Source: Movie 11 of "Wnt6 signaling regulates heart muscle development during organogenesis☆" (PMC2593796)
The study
The authors lower or raise the level of the secreted signal Wnt6 in Xenopus embryos and examine the heart-forming region, heart muscle tissue and heart-related gene expression.

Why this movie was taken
It shows the heart area of one living transgenic embryo at stage 42, for comparison with a non-transgenic control filmed separately. The transgene carries full-length xWnt6 under a heat shock promoter, together with GFP used to sort embryos; heat shock was given at stage 22. This is a single-panel, ordinary visible-light colour view with no fluorescent marker shown. Anterior is to the right; the dark round eye is near the right side. The heart area is in the field, but no label marks its borders. Frame interval, playback speed and scale are not given, and no clock is printed.

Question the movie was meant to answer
What movement, if any, is there in the heart area of this embryo, and what is its pattern over time?

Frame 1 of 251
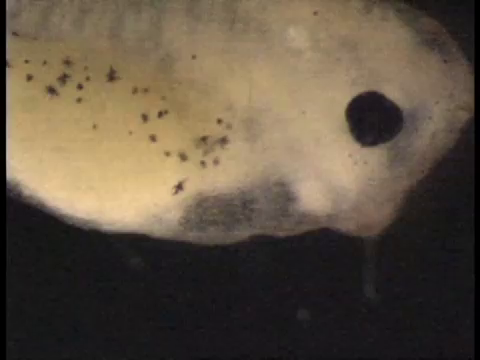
This is the front half of a living stage 42 Xenopus tadpole. Pigmented retina darkens the eye, segmented trunk muscle lies dorsally, and scattered melanophores cover the flank above a gut still packed with pale yolk. Beneath the head, the cement gland probably secretes the faint strand that hangs from it.

The heart should lie ventrally, behind the gill region and in front of the gut. In normal Xenopus, beating begins around the mid-thirties stages; by stage 42 a looped heart with atria, a ventricle and an outflow tract contracts rhythmically, because electrical excitation releases calcium that drives the sarcomeres.

Here, heat shock at stage 22 was used to switch on extra Wnt6, after heart precursors are specified but before most make contractile proteins. In other work, Wnt/β-catenin signalling at early stages can restrain heart muscle formation, so the movie tests whether this embryo built enough working myocardium to beat.

For now, the tissue in the expected region forms a dusky, more translucent patch between the opaque yolk and the head. It may be a fluid-filled pericardial space or thin tissue; I cannot distinguish chambers or an obvious pool of red blood. One frame cannot show whether anything contracts, nor how strongly the transgene is expressed.

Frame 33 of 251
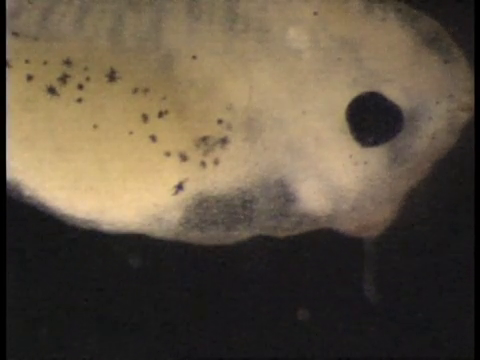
The heart region shows no detectable beat over this interval. The dusky ventral patch between gut and head keeps the same outline and shading, and the thin body wall beneath it is not tugged in and out, as a filling and emptying ventricle would probably do. The trunk muscle is quiet too, so body twitching is not masking cardiac motion.

This stillness fits too little working myocardium, but heart muscle could also be present and fail to contract because excitation or calcium release is faulty. A pause between beats, or contractions too weak or deep to see, also remains possible, especially as the real duration of these frames is unknown.

A still heart need not mean a dead embryo: in other work, Xenopus tadpoles survive for days without circulation, since oxygen diffuses through the skin and cells still draw on stored yolk. The intact tissues here are compatible with that.

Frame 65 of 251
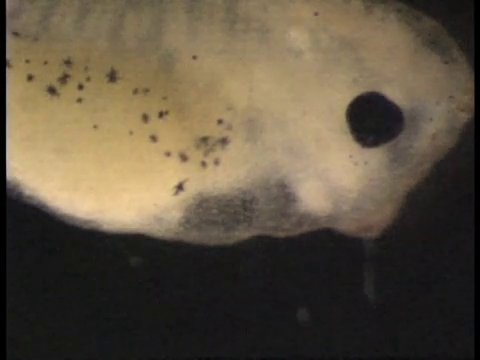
The heart region still shows no beat to the eye, but a very faint flicker may be present where the upper edge of the dusky ventral tissue meets the paler tissue below the gills. It covers less than half an eye's width, and there are too few cycles so far to call it a rhythm. The dusky patch keeps its borders with the yolky gut and the pale tissue beneath the head, and the body wall under it does not pulse. The faint shift in tone across head and flank alike is a camera effect and not blood entering a chamber.

In normal tadpoles near this stage the heart usually beats more than once a second, because pacemaker cells depolarise spontaneously and gap junctions spread each impulse through the myocardium. If these frames play near real time, only about two beats should have passed in this stretch. Strong pumping is therefore unlikely, but a small or deep piece of beating muscle is not excluded. Telling missing muscle from weak muscle needs staining for muscle proteins or heart gene expression.

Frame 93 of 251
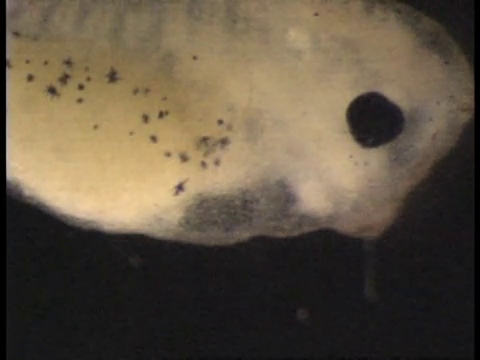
A small piece of the heart region probably beats very weakly. The tissue at the upper edge of the dusky patch, just behind its darker part, brightens and dims about every 18 frames, too faintly to notice by eye and over less than half an eye's width. The larger dusky tissue, grainy next to the gut and darker toward the head, neither shrinks nor darkens in turn, so I see no large chambers filling and emptying in sequence. In a normal looped heart, atria and ventricle contract one after the other because conduction slows between them. These two dusky parts may simply be a cavity seen through thin body wall.

A repeating pulse this local suggests a small muscle remnant, or a deeper beat passed on to the tissue above it. The gill region and ventral skin do not visibly move with it, so the contraction is weak or buried. Attributing that weakness to extra Wnt6 depends on the separately filmed control and on more embryos.

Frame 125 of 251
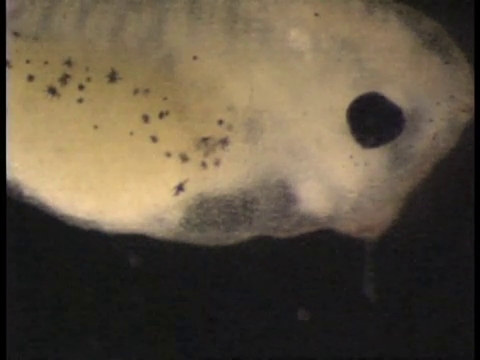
The small spot at the upper edge of the dusky tissue keeps pulsing halfway through the movie, dimming near frames 108 and 126, again about 18 frames apart. Its steady spacing argues for pacemaker-driven heart muscle and against random flicker. The dusky tissue below it keeps its size and shade and the body wall does not pulse, so whatever contracts shifts little tissue. A strongly pumping ventricle is hard to reconcile with this view.

The jaw and trunk make no movement of their own; the whole tadpole only shifts very slowly. It may be resting or anaesthetised; the background does not say. Common fish and amphibian anaesthetics block the sodium channels that nerves and muscle need for action potentials (PMC4077833), yet at usual doses the heart generally keeps beating on its own pacemaker. Anaesthesia could therefore explain the quiet body more easily than such a feeble beat, making a comparably treated control important.

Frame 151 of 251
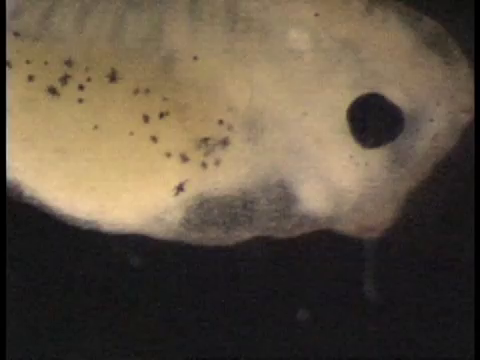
The weak beat continues without a pause: the spot at the upper edge of the dusky tissue dims near frames 126 and 145, about 19 frames apart. Impulses therefore seem to arrive regularly, with no sign of pacemaker cells firing only occasionally or of long gaps from blocked impulses. What is poor is the movement each impulse produces. The dusky tissue as a whole neither fills nor empties, and the melanophores in the skin just above keep their spacing, so nothing beneath is visibly pulling on the flank.

A regular rhythm with little visible contraction fits a heart that is excited but has too little working muscle, although a small or deeply placed heart would look similar from the side.

If the dusky tissue is a fluid-filled pericardial space, it would fit other work in which embryos with abnormal hearts accumulate fluid around them (PMC5715680). That swelling usually develops over hours, so its steady size here neither supports nor excludes it.

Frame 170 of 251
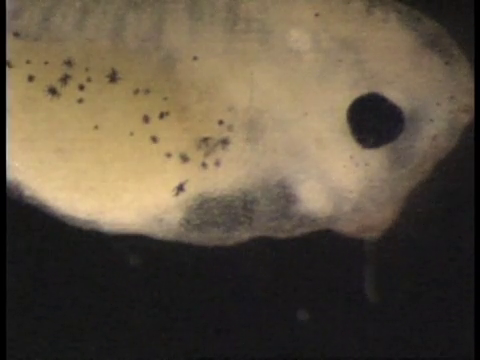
The small upper spot goes through about one more weak cycle, brightening near frame 154 and dimming near frame 164. The rest of the dusky tissue keeps its borders against the gut and head, and the body wall beneath it does not pulse. Changes in its grain follow no rhythm, so they are not evidence of moving blood.

The spot's pulse is also almost neutral in colour. Haemoglobin absorbs some wavelengths far more than others, so a pulse of red blood would probably tint the tissue; small shifts of pale tissue fit better. By this stage in normal tadpoles, haemoglobin-filled cells from the ventral blood island circulate, driven by the ventricle, but I see no red blood surging here. That fits poor pumping only weakly, because early blood is pale and yolk hides deep vessels. The pulse therefore shows that something contracts, but not whether it moves blood or how much heart muscle this embryo made.

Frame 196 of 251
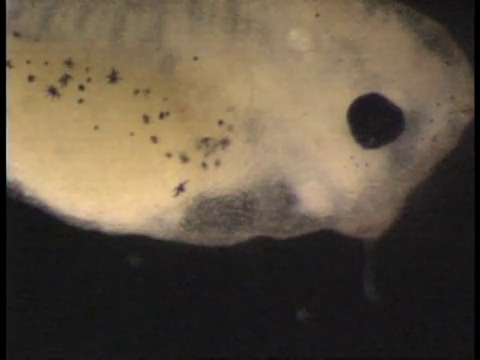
The weak beat goes on: the upper spot is brightest near frames 173 and 191 and dimmest near frame 182, the same spacing as before. The dusky tissue below neither narrows nor swells, its border with the pale tissue beneath the head stays put, and the body wall does not pulse. The contraction stays small and local, with no sign of recruiting a larger chamber.

Timing helps in weighing the causes. At ordinary rearing temperatures, about two days separate stage 22 from stage 42, and heat shock promoters usually drive only a burst of transcription. Most of the extra Wnt6 has therefore probably gone, unless the promoter leaks or the protein persists. If Wnt6 caused this weak beat, a lasting developmental defect, such as too few precursors becoming contractile muscle, seems more likely than a direct, ongoing block of excitation. The steady rhythm points the same way, since pacemaking seems to work, though poor calcium release or weak sarcomeres could also leave the beat feeble.

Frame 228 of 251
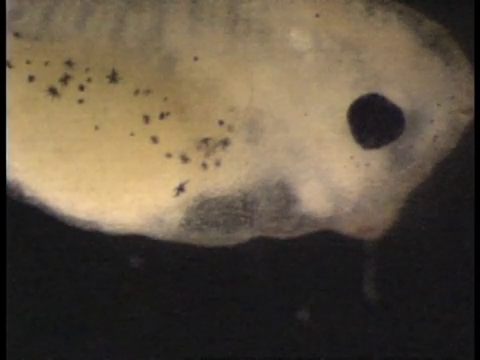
The upper spot pulses at least as clearly as before, dimming near frames 199 and 217 and brightening between them, so a rhythm of about 18 frames per beat is well supported. The dusky tissue below still neither fills nor empties, and its borders with the gut and the pale tissue beneath the head stay put. Changes in its grain come and go without rhythm, so the beat remains confined to a small place.

A lasting shortage of muscle could arise because heart mesoderm normally divides into contractile myocardium and non-muscle pericardium. In other work on Xenopus, Wnt6 from the epidermis directs nearby heart mesoderm to become thin pericardium, while myocardium forms farther from the source (PMC9363125). Wnt/β-catenin signalling can also lower expression of the GATA factors that heart muscle formation needs (PMC5814753). Extra Wnt6 might therefore have moved precursors into the pericardial programme, leaving a large cavity with a small beating remnant. That is a guess: the movie shows a weak beat, not which cell types are present.

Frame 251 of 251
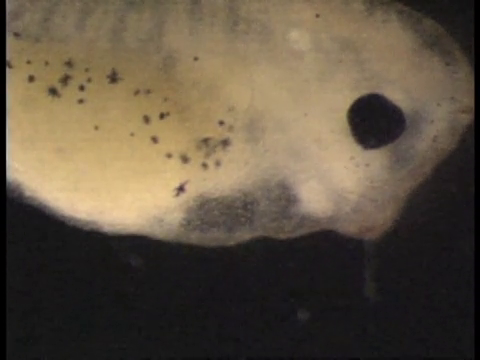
The heart region ends the movie with no beat obvious to the eye. In this last stretch the upper spot's pulse is hard to separate from noise, but one more bright and dim phase, near frames 231 and 239, roughly keeps the earlier rhythm. The dusky tissue keeps its borders with the gut and head, and the body wall under it does not pulse.

The answer from this embryo is a very weak, regular, local beat, about one every 18 frames and some 13 cycles in all, without visible pumping of a large chamber. In the separately filmed non-transgenic control, the heart beats every 17 frames or so, but changes local brightness by about 20%, against less than 1% here. The pace is thus near the control's while the movement is much smaller, which favours too little working or visible myocardium over a failed pacemaker. A deep or sideways-turned heart could still hide part of the beat. Staining for troponin or myosin would show how much muscle formed, and calcium imaging would show how far excitation spreads.

The beating control argues that such a heart can be filmed this way, but a heat-shocked GFP-only transgenic would be needed to exclude harm from heat or transgenesis.

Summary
A Xenopus heart is a muscle pump: pacemaker cells fire spontaneously, gap junctions spread the impulse, and calcium release makes sarcomeres shorten, driving blood through atria, ventricle and outflow tract. In normal tadpoles this is well established by stage 42. In this embryo, given a Wnt6 heat shock at stage 22, no beat is obvious to the eye, but a small spot at the upper edge of the dusky ventral tissue brightens and dims regularly, about every 18 frames. It is less than half an eye's width across and changes brightness by less than 1%. The dusky tissue itself keeps its size, two-part shading and borders from frame 1 to 251, and the body wall below does not pulse. Jaw and trunk make no movement of their own; the whole animal shifts and tilts slowly by about one twenty-fifth of an eye's width, which is not contraction. In the non-transgenic control the heart beats at nearly the same spacing, every 17 frames, but with about 20% brightness change. Pacemaking therefore seems to work here while contraction is very weak. Other work shows that Wnt6 favours pericardium over heart muscle in Xenopus (PMC9363125), so a shortage of contractile myocardium is plausible but not shown. Muscle that is present but contracts weakly, or a heart hidden deep, remains possible.

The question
There is movement in the heart area: a feeble, local, regular pulse with a period of about 18.4 frames, some 13 cycles in the movie. It keeps its phase through all four quarters and is clearest between frames 93 and 228; in the first 33 and last 23 frames alone it is hard to separate from noise. Repeated frames at a near-regular spacing suggest that 25-frames-per-second video was converted to 30, so playback is probably real time and the rate probably near 100 beats per minute, but the source does not state it. There is good evidence against a large chamber pumping in view. The movie cannot show whether the pulse moves blood, whether the spot is the heart itself or tissue pushed by it, or how much muscle lies deeper. The heart's borders are unmarked. The cause, including Wnt6, cannot be judged from one embryo and one control.

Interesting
1. The beat has a near-control pace but roughly one thirtieth of the control's relative brightness change (period 18 against 17 frames). This could mean working pacemaker tissue with little contractile ventricle; the pulsing spot's upper position would suit the inflow or atrial end. View and lighting differ between the movies, so the ratio is rough. Confidence in the rhythm is high, in its source low. Calcium imaging with troponin staining would test it.

2. The dusky ventral tissue has a grainy part beside the gut and a darker part toward the head, together about two eye widths long (frames 1 to 251), and it looks more extensive than the translucent space around the beating heart in the non-transgenic control. It could be an enlarged pericardial cavity, fluid that collected because pumping is poor, or thin ventral tissue. Confidence in the larger size is moderate; in its identity, low. Sections stained for a pericardial marker would tell.

3. Melanophores on the flank look smaller and more compact than the large branched ones in the non-transgenic control. Neural crest development or pigment dispersal might differ, or this may be normal variation or lighting. Confidence is low. Counts in heat-shocked controls and crest markers such as sox10 would help.

